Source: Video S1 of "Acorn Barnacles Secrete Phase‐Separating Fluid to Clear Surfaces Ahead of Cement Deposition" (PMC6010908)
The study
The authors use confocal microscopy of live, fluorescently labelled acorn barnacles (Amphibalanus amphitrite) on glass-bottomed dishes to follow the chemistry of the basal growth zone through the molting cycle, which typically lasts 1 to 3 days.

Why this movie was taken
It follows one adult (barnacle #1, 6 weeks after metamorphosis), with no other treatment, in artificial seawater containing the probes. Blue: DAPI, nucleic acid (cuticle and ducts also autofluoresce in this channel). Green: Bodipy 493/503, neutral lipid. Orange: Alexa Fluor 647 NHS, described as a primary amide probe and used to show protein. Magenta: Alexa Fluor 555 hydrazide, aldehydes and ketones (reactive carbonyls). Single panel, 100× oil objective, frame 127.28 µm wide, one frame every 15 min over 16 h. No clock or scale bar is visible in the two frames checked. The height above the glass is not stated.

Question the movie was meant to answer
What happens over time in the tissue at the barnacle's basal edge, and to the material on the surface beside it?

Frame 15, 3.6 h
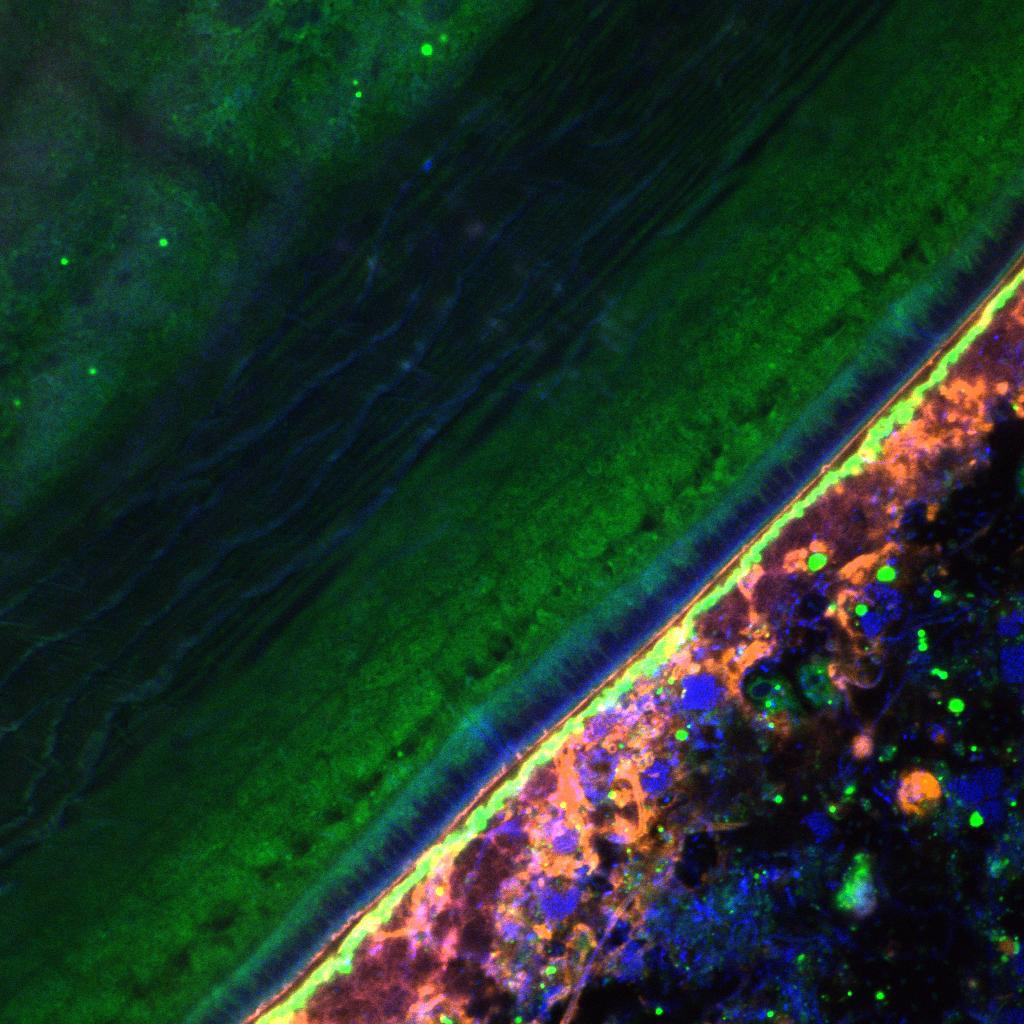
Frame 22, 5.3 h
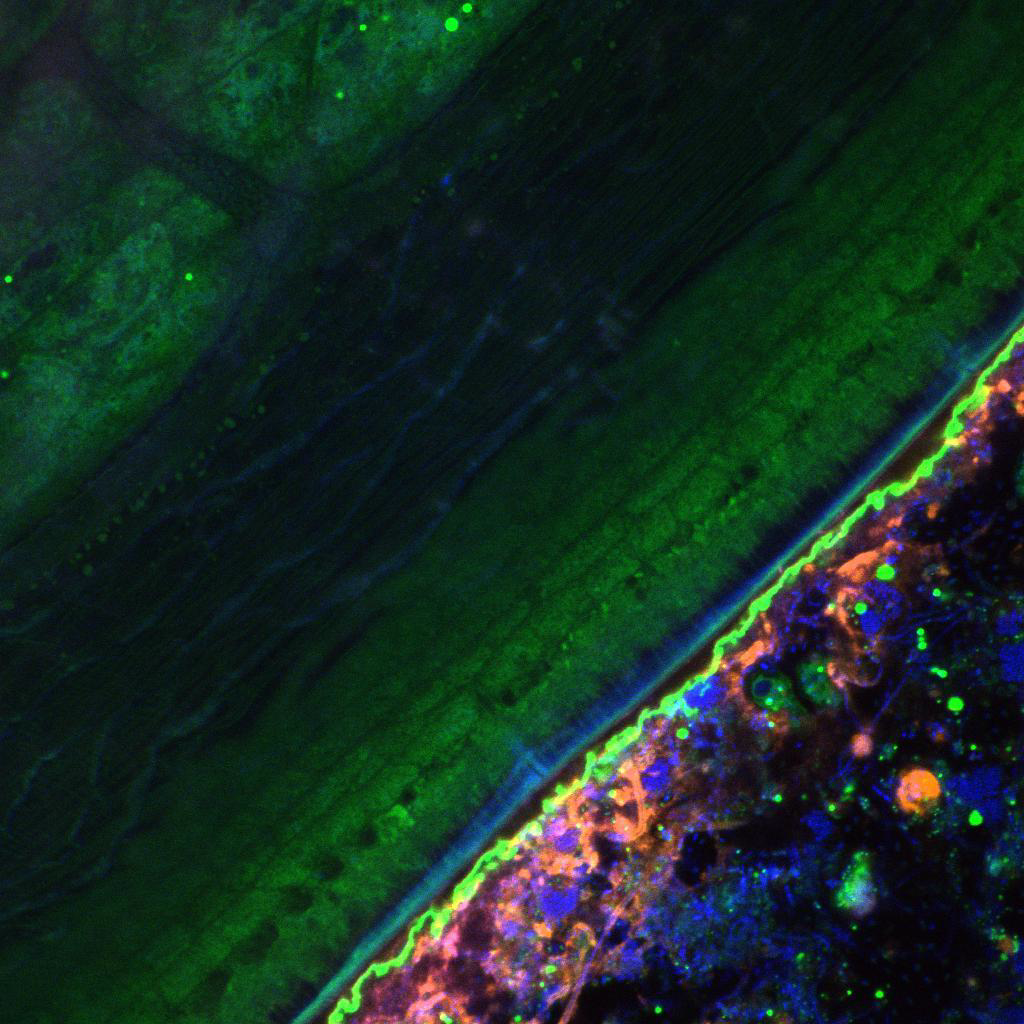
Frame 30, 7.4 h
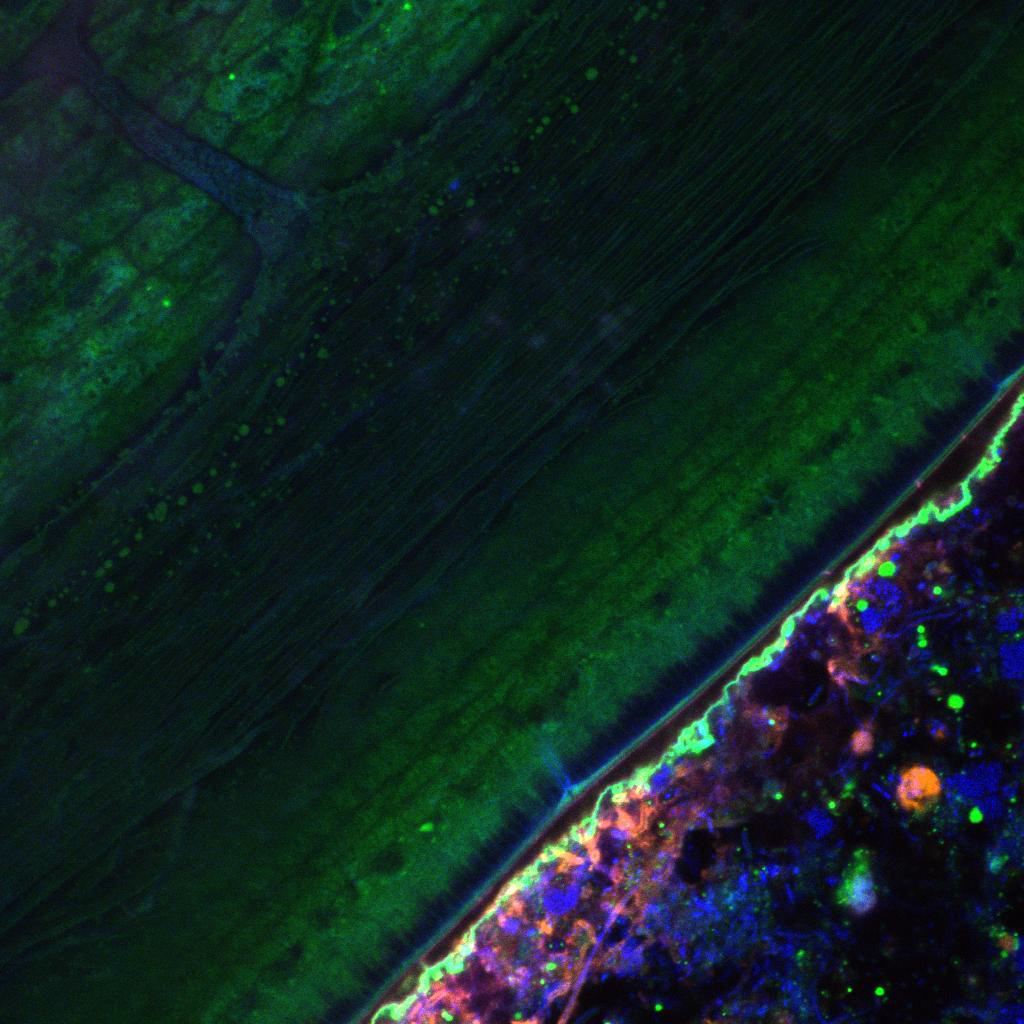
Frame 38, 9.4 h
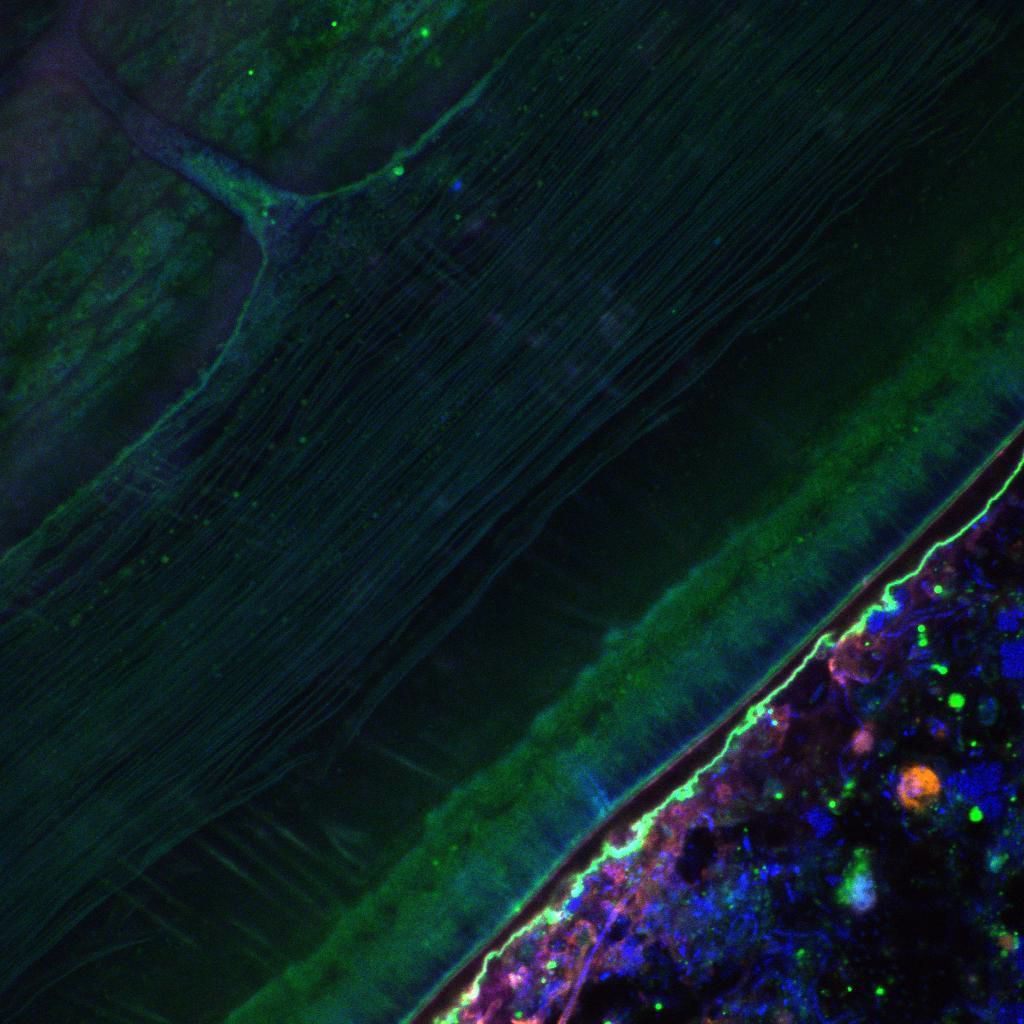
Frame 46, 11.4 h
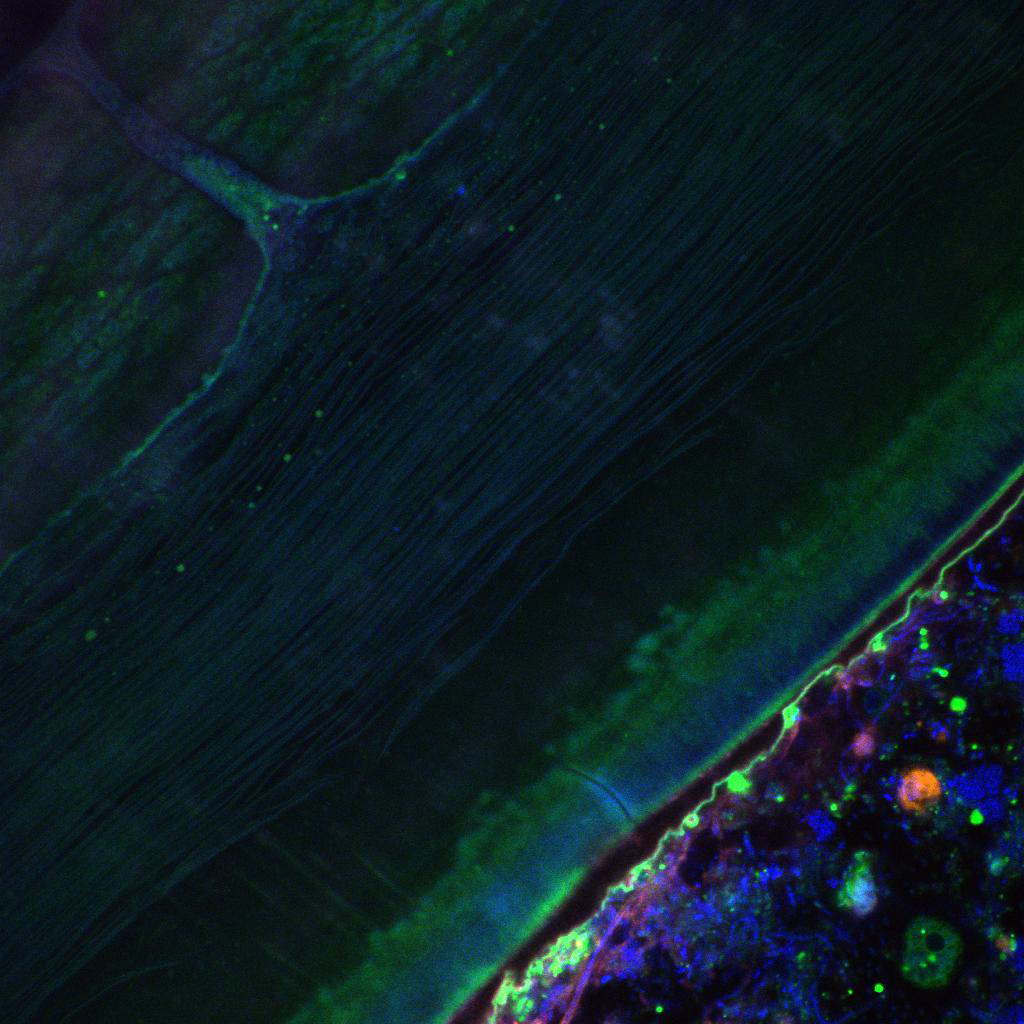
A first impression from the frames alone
Deposit loses its protein signal as the lipid front reaches it, without a heap building ahead. Seen: NHS-rich clumps and the diffuse carpet disappear as the front crosses, while a distant NHS-bright body stays bright to 16 h. No growing pile of debris is pushed ahead. Notes: in the densest belt, loss follows contact within about two hours. Inference: the front lifts, dissolves or chemically alters biofilm instead of bulldozing it. Overriding by tissue out of focus, or quenching within the secretion, remains possible.

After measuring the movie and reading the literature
Barnacle's oily front clears biofilm from glass
As a growing barnacle spreads, labelled biofilm vanishes from view within about two hours of its oily edge fluid arriving and only a few percent of it collects ahead, which fits the lifting-off that the original authors already reported.

A barnacle must extend its base over glass already carrying biofilm. The reader saw protein-rich deposit vanish as the oily line reached it, with no heap ahead, and suggested lifting, dissolving or chemical alteration.

What could not be tested comes first: there is no stack of this movie and no stain of the covered ground, so the fate of the material is inferred.

The observation holds for this one front. All 308 of 308 red-rich patches fell below half within two hours of contact, 289 below a quarter, while patches not yet reached kept 93% over the same frames. The distant orange body stayed bright, about 10 µm from the line at the end. Two points need narrowing. Some fading precedes contact: 83 of 308 patches had lost over a quarter an hour earlier. And a weak rim does form late, above 1.5 times the original ground in 24 of 27 strips at the end; yet it holds at most 2% of the red swept. Blue excess is larger, mostly 6-9%. The material just ahead moves outward at about 5% of the line's speed. Bulldozing is thus minor in this plane, not absent.

The interpretation is partly supported. Blue objects dim at the line too (12 of 12 at one hour, two recovering by two hours), so the contact step is not just a failing protein label. S3 proves to be the same field nearer the glass. There 320 of 320 patches also dimmed, and the line runs ahead of its upper position in 27 of 27 strips, as a wedge undercutting the deposit would. Against this, blue landmarks suggest a plane offset as large as the lead, and 27 of 320 lower patches are bright again by two hours. In a second barnacle one thick clump left with its lipid skin over two hours; lifting or dissolving would both fit. Oxidation, enzymes and surfactant action are untested here. A slow field-wide colour change before contact shows no clear gradient with distance and may be dye behaviour.

The core is already published with this movie. The abstract says nearby biofilms oxidise and lift off as the secretion advances; Figure 4e shows removal in side view; the text has the cuticle carrying matter away. Figures 1 and 3 do not show this event. Searches gave no other report in adult barnacles. What is added is measurement. I score it low for novelty: real, and explained by its authors.

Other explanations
1. Dissolution or digestion in place: about 15%. For: smooth 2 h fade of the S2 clump. Against: DAPI-bright and red matter go together at the line; Figure 4e shows raised material. Protease or peroxide reporters would decide; not available.
2. Bulldozing as the main route: about 5%. For: weak rim, more than 1.5 times original in 24 of 27 strips at the end, and a 5% shove. Against: the rim holds at most 2% of swept red.
3. Quenching or oxidation of NHS alone: under 5% for the contact step (other dyes' objects dim). It may explain the slow pre-contact decline, as may bleaching or dye uptake: blue/red ratio in unreached patches about doubles by frames 36-44 with no clear gradient over 1.5-16 µm.
4. Tissue overriding an intact layer: under 5% for a layer reaching the lower plane, since 320 of 320 patches dim there. A film thinner than about 0.5 µm is not excluded.
5. Drift, focus or splice artefact: about 2%. Against: unreached patches keep 0.93 over the same frames.

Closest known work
PMC6010908 (opened; source paper, and the only paper opened): same movie, same event, same conclusion of lift-off with oxidation. Left as new: numbers only (loss curve, rim size, plane offset).
PMC6969031, PMC7230167, PMC8639568 (search hits, not opened): larval adhesive composition and cross-linking. PMC4619306 (search hit, not opened): molt-dependent cement genes. Gohad et al. (cited in the source, not opened): void between biofilm and cyprid plaque, as the source describes it.
Six searches showed no other report of adult barnacles clearing biofilm; the search covers openly licensed titles and abstracts only.

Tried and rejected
My first report said 31 usable strips; 4 edge strips leave the image. It also called the late heap excess weak from strip-pooled averages; per-strip ratios are larger, so the claim now rests on the share of swept signal. Fixed-box readings of the 'ball' missed it and hit the pink body; replaced by tracking. Patch counts differ slightly between calls (314 and 308 red-rich; 24 and 12 blue-only) because patch size and time limits differ. Plane registration over regions containing the front was biased; landmarks used instead. One script failed. Front offset before movement starts is not used. S4, S6 and S7 viewed only. Display colours could not be unmixed cleanly.

